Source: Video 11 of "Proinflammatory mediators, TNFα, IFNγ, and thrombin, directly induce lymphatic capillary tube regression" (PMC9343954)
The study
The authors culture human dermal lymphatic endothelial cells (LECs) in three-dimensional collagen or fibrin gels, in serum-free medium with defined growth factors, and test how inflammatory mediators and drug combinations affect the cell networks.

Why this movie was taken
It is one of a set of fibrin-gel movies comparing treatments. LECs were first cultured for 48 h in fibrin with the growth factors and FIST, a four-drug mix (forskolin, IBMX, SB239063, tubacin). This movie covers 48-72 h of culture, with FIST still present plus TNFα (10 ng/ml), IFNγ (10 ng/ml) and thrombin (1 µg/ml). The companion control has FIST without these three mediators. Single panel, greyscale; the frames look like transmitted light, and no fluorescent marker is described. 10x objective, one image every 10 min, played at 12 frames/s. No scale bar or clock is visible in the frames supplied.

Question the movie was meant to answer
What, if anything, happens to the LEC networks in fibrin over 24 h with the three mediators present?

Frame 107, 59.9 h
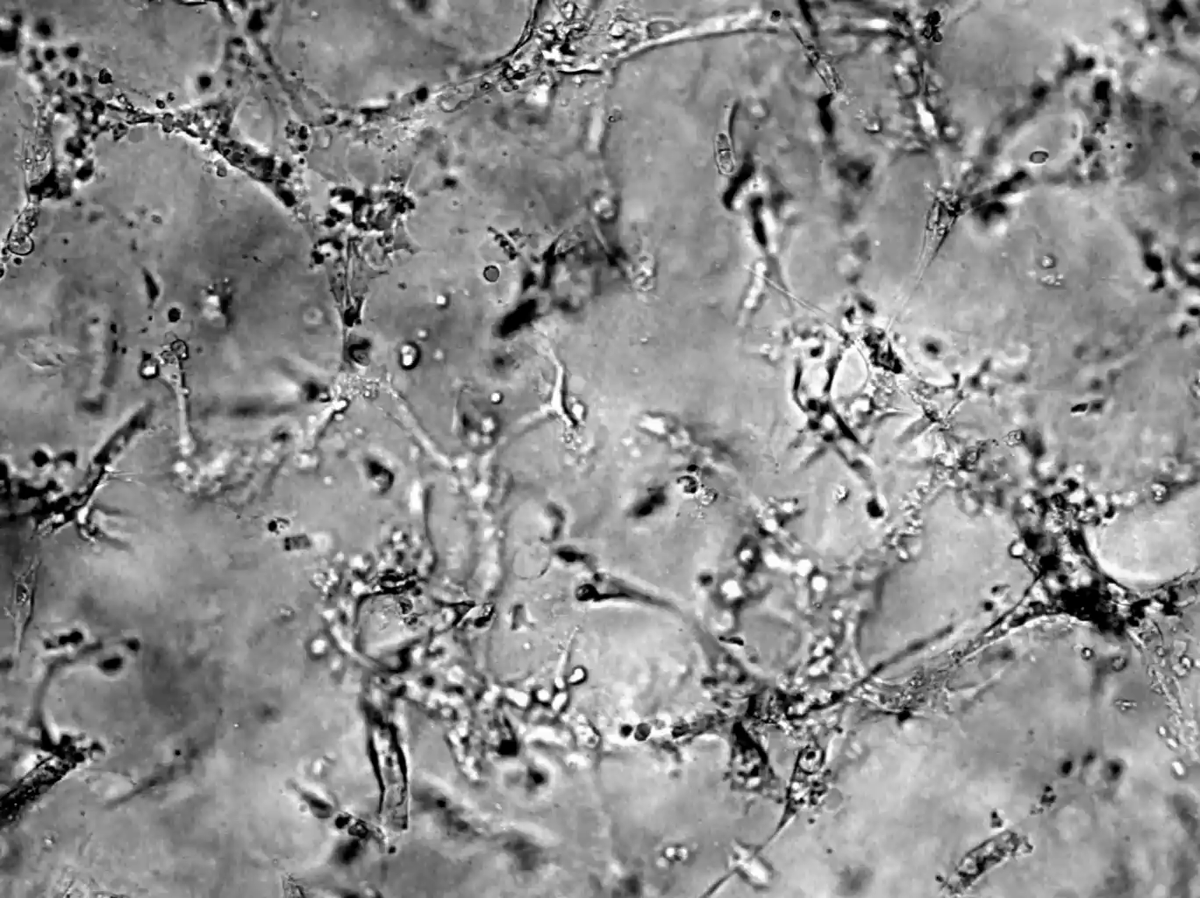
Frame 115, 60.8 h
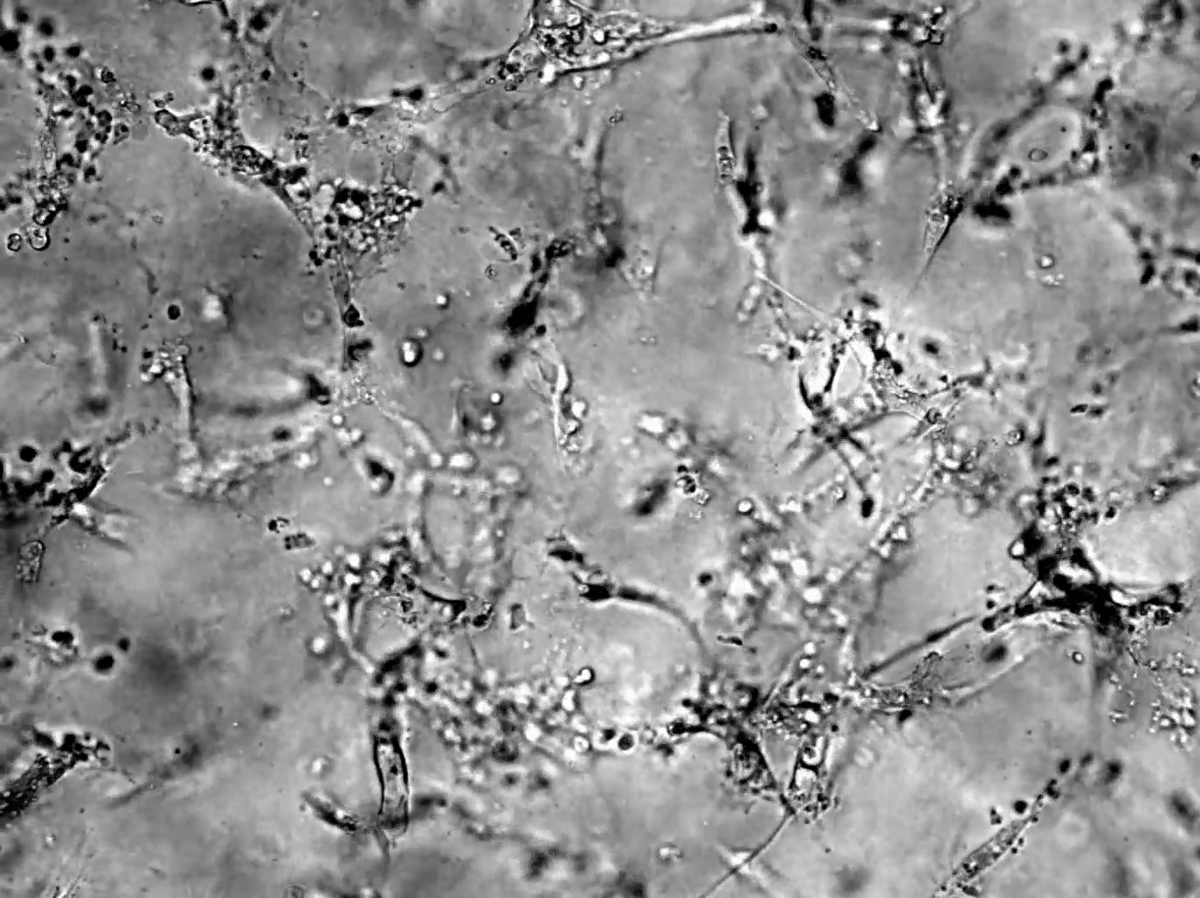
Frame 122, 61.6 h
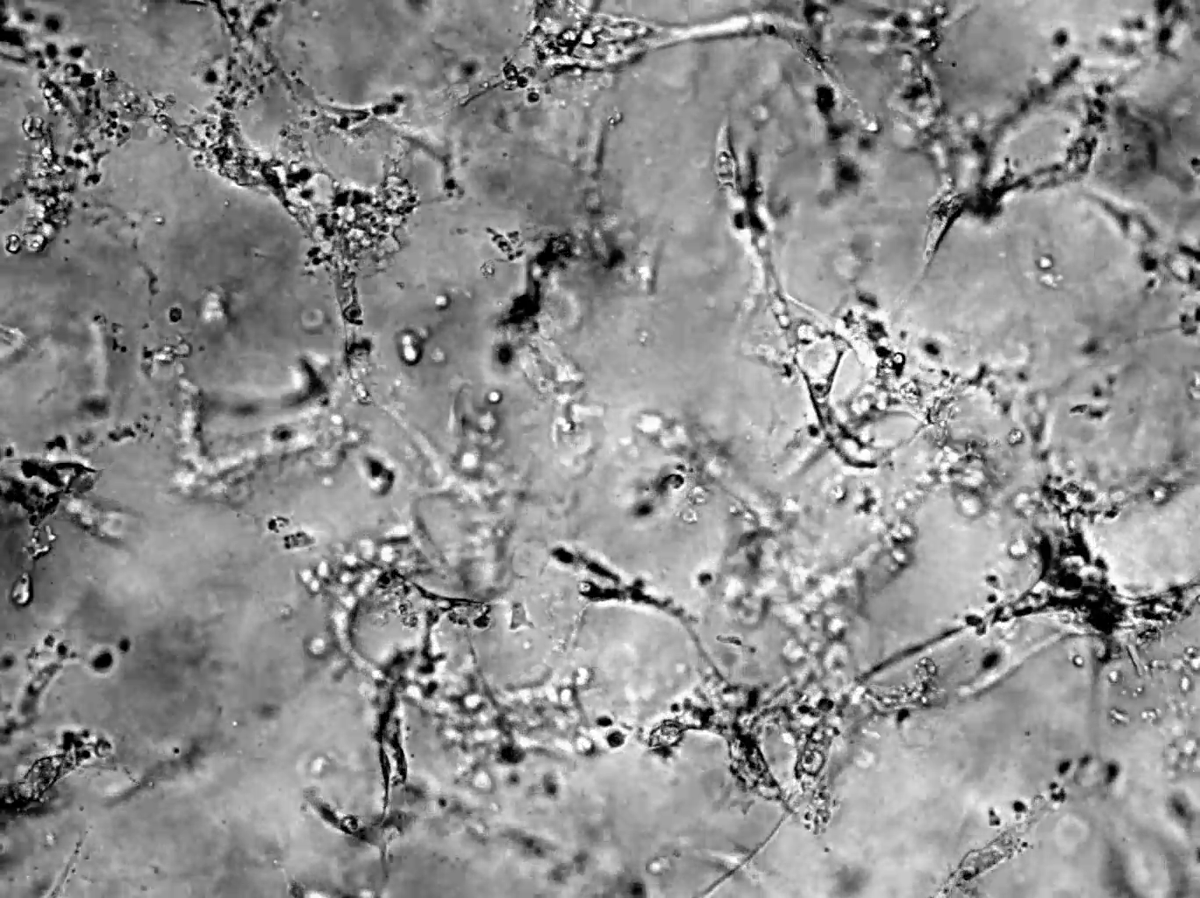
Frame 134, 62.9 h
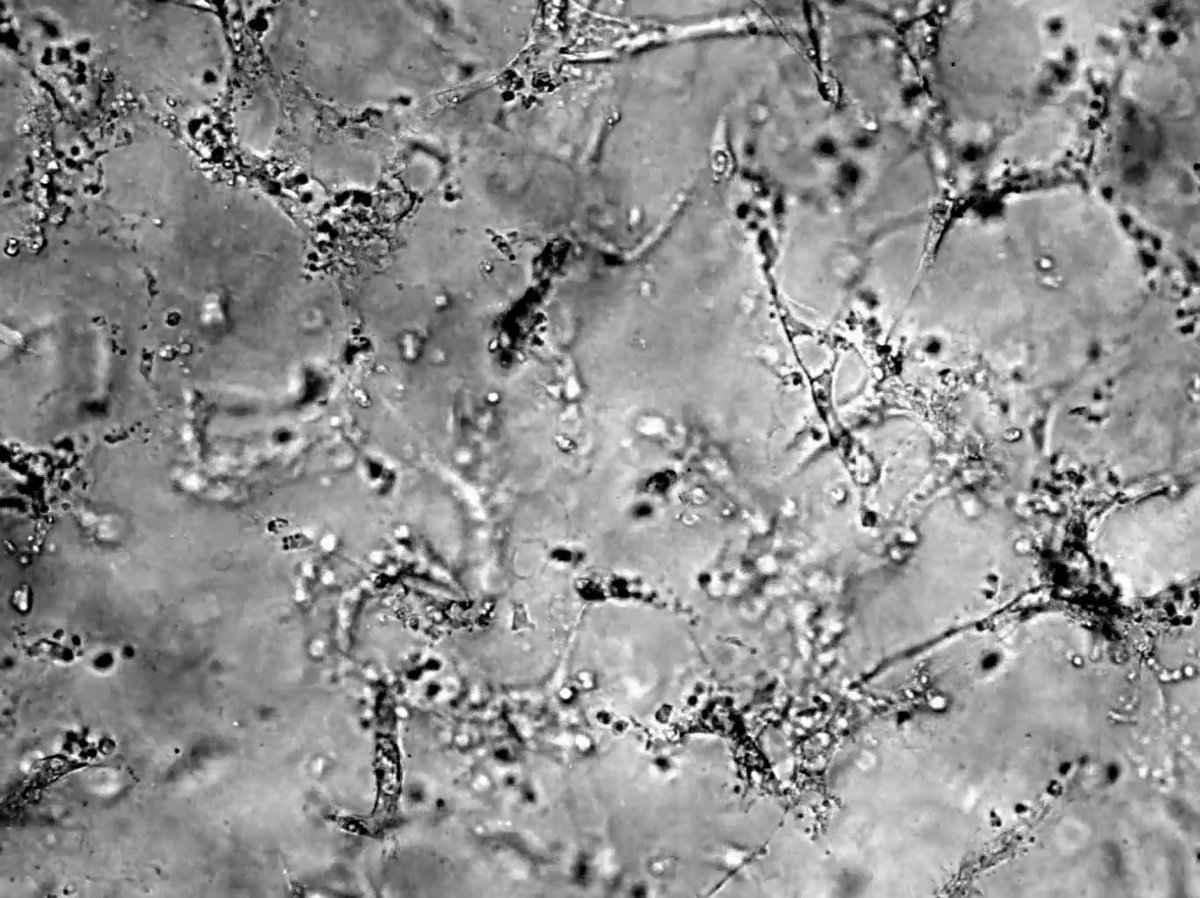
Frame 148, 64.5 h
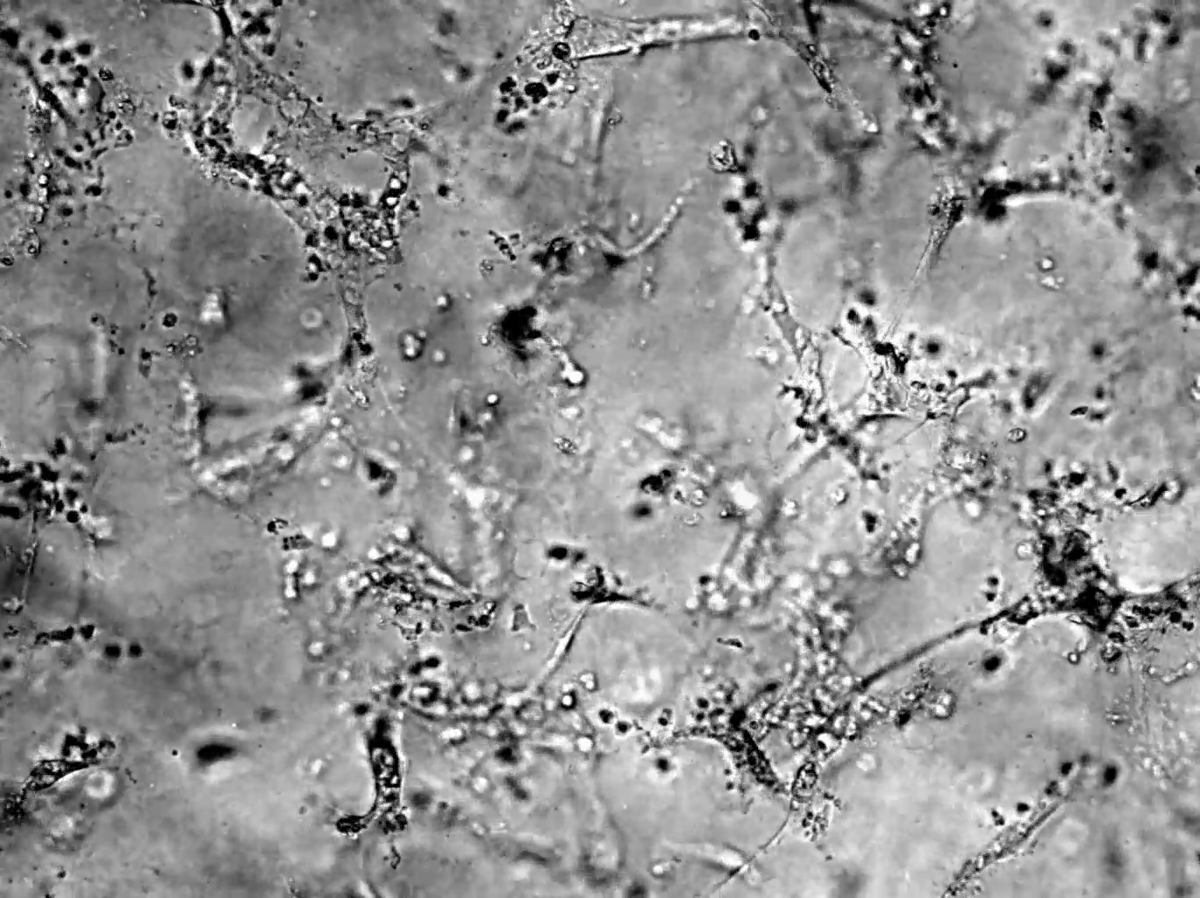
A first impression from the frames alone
Smooth two-edged structures persist almost unchanged for about 10 h while nearby cords become beads. Seen: from about 60-61 h paired smooth edges left of centre, and similar pale profiles nearby, keep much the same place and outline through at least 69 h, and are largely still recognisable at 72 h. In-focus cells around them fragment. They show little beading, recoil or protrusion, unlike living or dying cords in this movie. The notes do not explain this stability. Inference: they could be empty tunnels or matrix sleeves left by LECs, cords stiffened around a lumen, or deeper cells spared by lower drug exposure. Each would alter the reading of the end state: lost cells with saved tubes, or depth-dependent survival. They are out of focus, so defocused debris is a serious alternative.

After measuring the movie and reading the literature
Blurred cord outlines linger while network dies
In one movie, one of four blurred cord outlines keeps both edges in place for about a day while the lymphatic cell network breaks up; the other three bead, fade or change shape, and nothing in the movie can show whether any of them is an empty tube.

The tests that would separate an empty tunnel from a dead or living cord (z-stack, cell and matrix stain, tracer) cannot be run on this single-plane, unstained movie. What follows concerns outlines only.

The movie shows lymphatic endothelial networks in fibrin breaking into beads over 24 h of TNFα, IFNγ and thrombin. The first reader noticed smooth two-edged profiles at left that seemed unchanged while neighbours died. Four profiles were examined; one keeps both edges in place and none is unchanged.

The lower edge of the "pair" is a cord that rounds into bright blobs at frames 77-97 and is then a granular trail. The upper edge is a separate band that appears about frames 88-92, fades, darkens, then loses its left half and branches at the right. The left-edge bar shrinks to an oval. The pale strand holds both edges within about 10 pixels in 138 of 142 distinct frames, 112 of 113 from frame 45, while its interior passes from smooth to beaded to pale.

Is that special? Blurred tiles are steadier than sharp ones (0.61 against 0.48), and the named structures spread through the blurred group. Against contrast-matched windows the strand is at the 95th percentile for frames 45-215, but only the 57th for 107-215, the period claimed. Its area resembles frame 1 poorly (0.22-0.29), so continuity from the very start is unproven. About a third of frames are near-repeats, and the authors stabilised the movies.

Blurred cord profiles persist in all three other movies opened, including the untreated control, but by eye a fixed outline outlasting its cells was seen in none of the three.

The ordinary account fits best: defocused cords and residue in a gel that has stopped being remodelled. Stained panels of the same treatment show blurred, stained strands among puncta; matching them to the movie is inference. Spared deep cells are less likely for the group because two of the four profiles bead, and collagen z-stacks show only puncta, but fibrin depth is untested.

A tunnel remains possible for one strand. The nearest opened paper, a review of the same assays, describes matrix-free guidance tunnels made during assembly; collagen-IV sleeves outlast regressed corneal vessels. The source paper's text and figures examined do not mention tracks after regression, and its schematic shows only dots. A 72 h z-stack with CD31, live/dead dye and labelled fibrin would settle it.

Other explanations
(a) Matrix tunnel, empty or debris-filled, at the pale strand only: about 20%. For: edges in place in 112/113 distinct frames from 45 on, beads between them at 107-122, paler afterwards; endothelial tubes in this lab's assays make matrix-free guidance tunnels. Against: 57th percentile over frames 107-215; texture remains inside; chosen after the fact; one strand; a cell remnant would look the same. A few thin, pale curved lines in Fig. 3B could be tunnel edges or cell remnants; unresolved.

(b) Deeper cords spared by lower exposure: about 10% as main cause, likelier for the upper band. For: it thickens and branches after frame 186. Against: the lower cord and strand bead; in collagen, CD31 z-stack projections with FIST plus mediators show puncta and no long tubes (Fig. 5A), though that is the other matrix. Depth was not measured.

(c) Codec or display freezing as sole cause: under 5%. Near-repeats every third frame and very stable late background (NCC up to 0.92) inflate stability, but the outlines change slowly.

(d) Cord stiffened around a lumen: no test possible here.

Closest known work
Nearest opened: PMC9441561 (passages), review from the same assay lineage. Same: endothelial tubes in 3D gels make vascular guidance tunnels, matrix-free spaces where cells later remodel. Differs: passages read concern assembly with pericytes, not regression, not LECs.

PMC6863948 (opened, passages): acellular collagen-IV sleeves persist after vessel regression in rat cornea. Same: outline outlasts cells. Differs: blood vessels in vivo with stained basement membrane.

PMC3877341: search hit only, not opened.

Left as new: at most, that one LEC strand in fibrin may keep its outline after mediator-induced beading. Searches 28-30 and 32-34 returned no paper on this, but cover only openly licensed titles and abstracts.

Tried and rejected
"Unusually stable as a group": rejected by blurred-tile comparison, though a few upper-band and strand tiles are high for 107-192. "Smooth and unchanged": rejected for all four by crops. "Drift": negligible after 107; 14.7 px early. Strand edge test against contrast-matched windows: high for 45-215, ordinary for 107-215. Upper-band end-finder failed. The tile and NCC measures do detect change: midline debris scores 0.18-0.32 late.

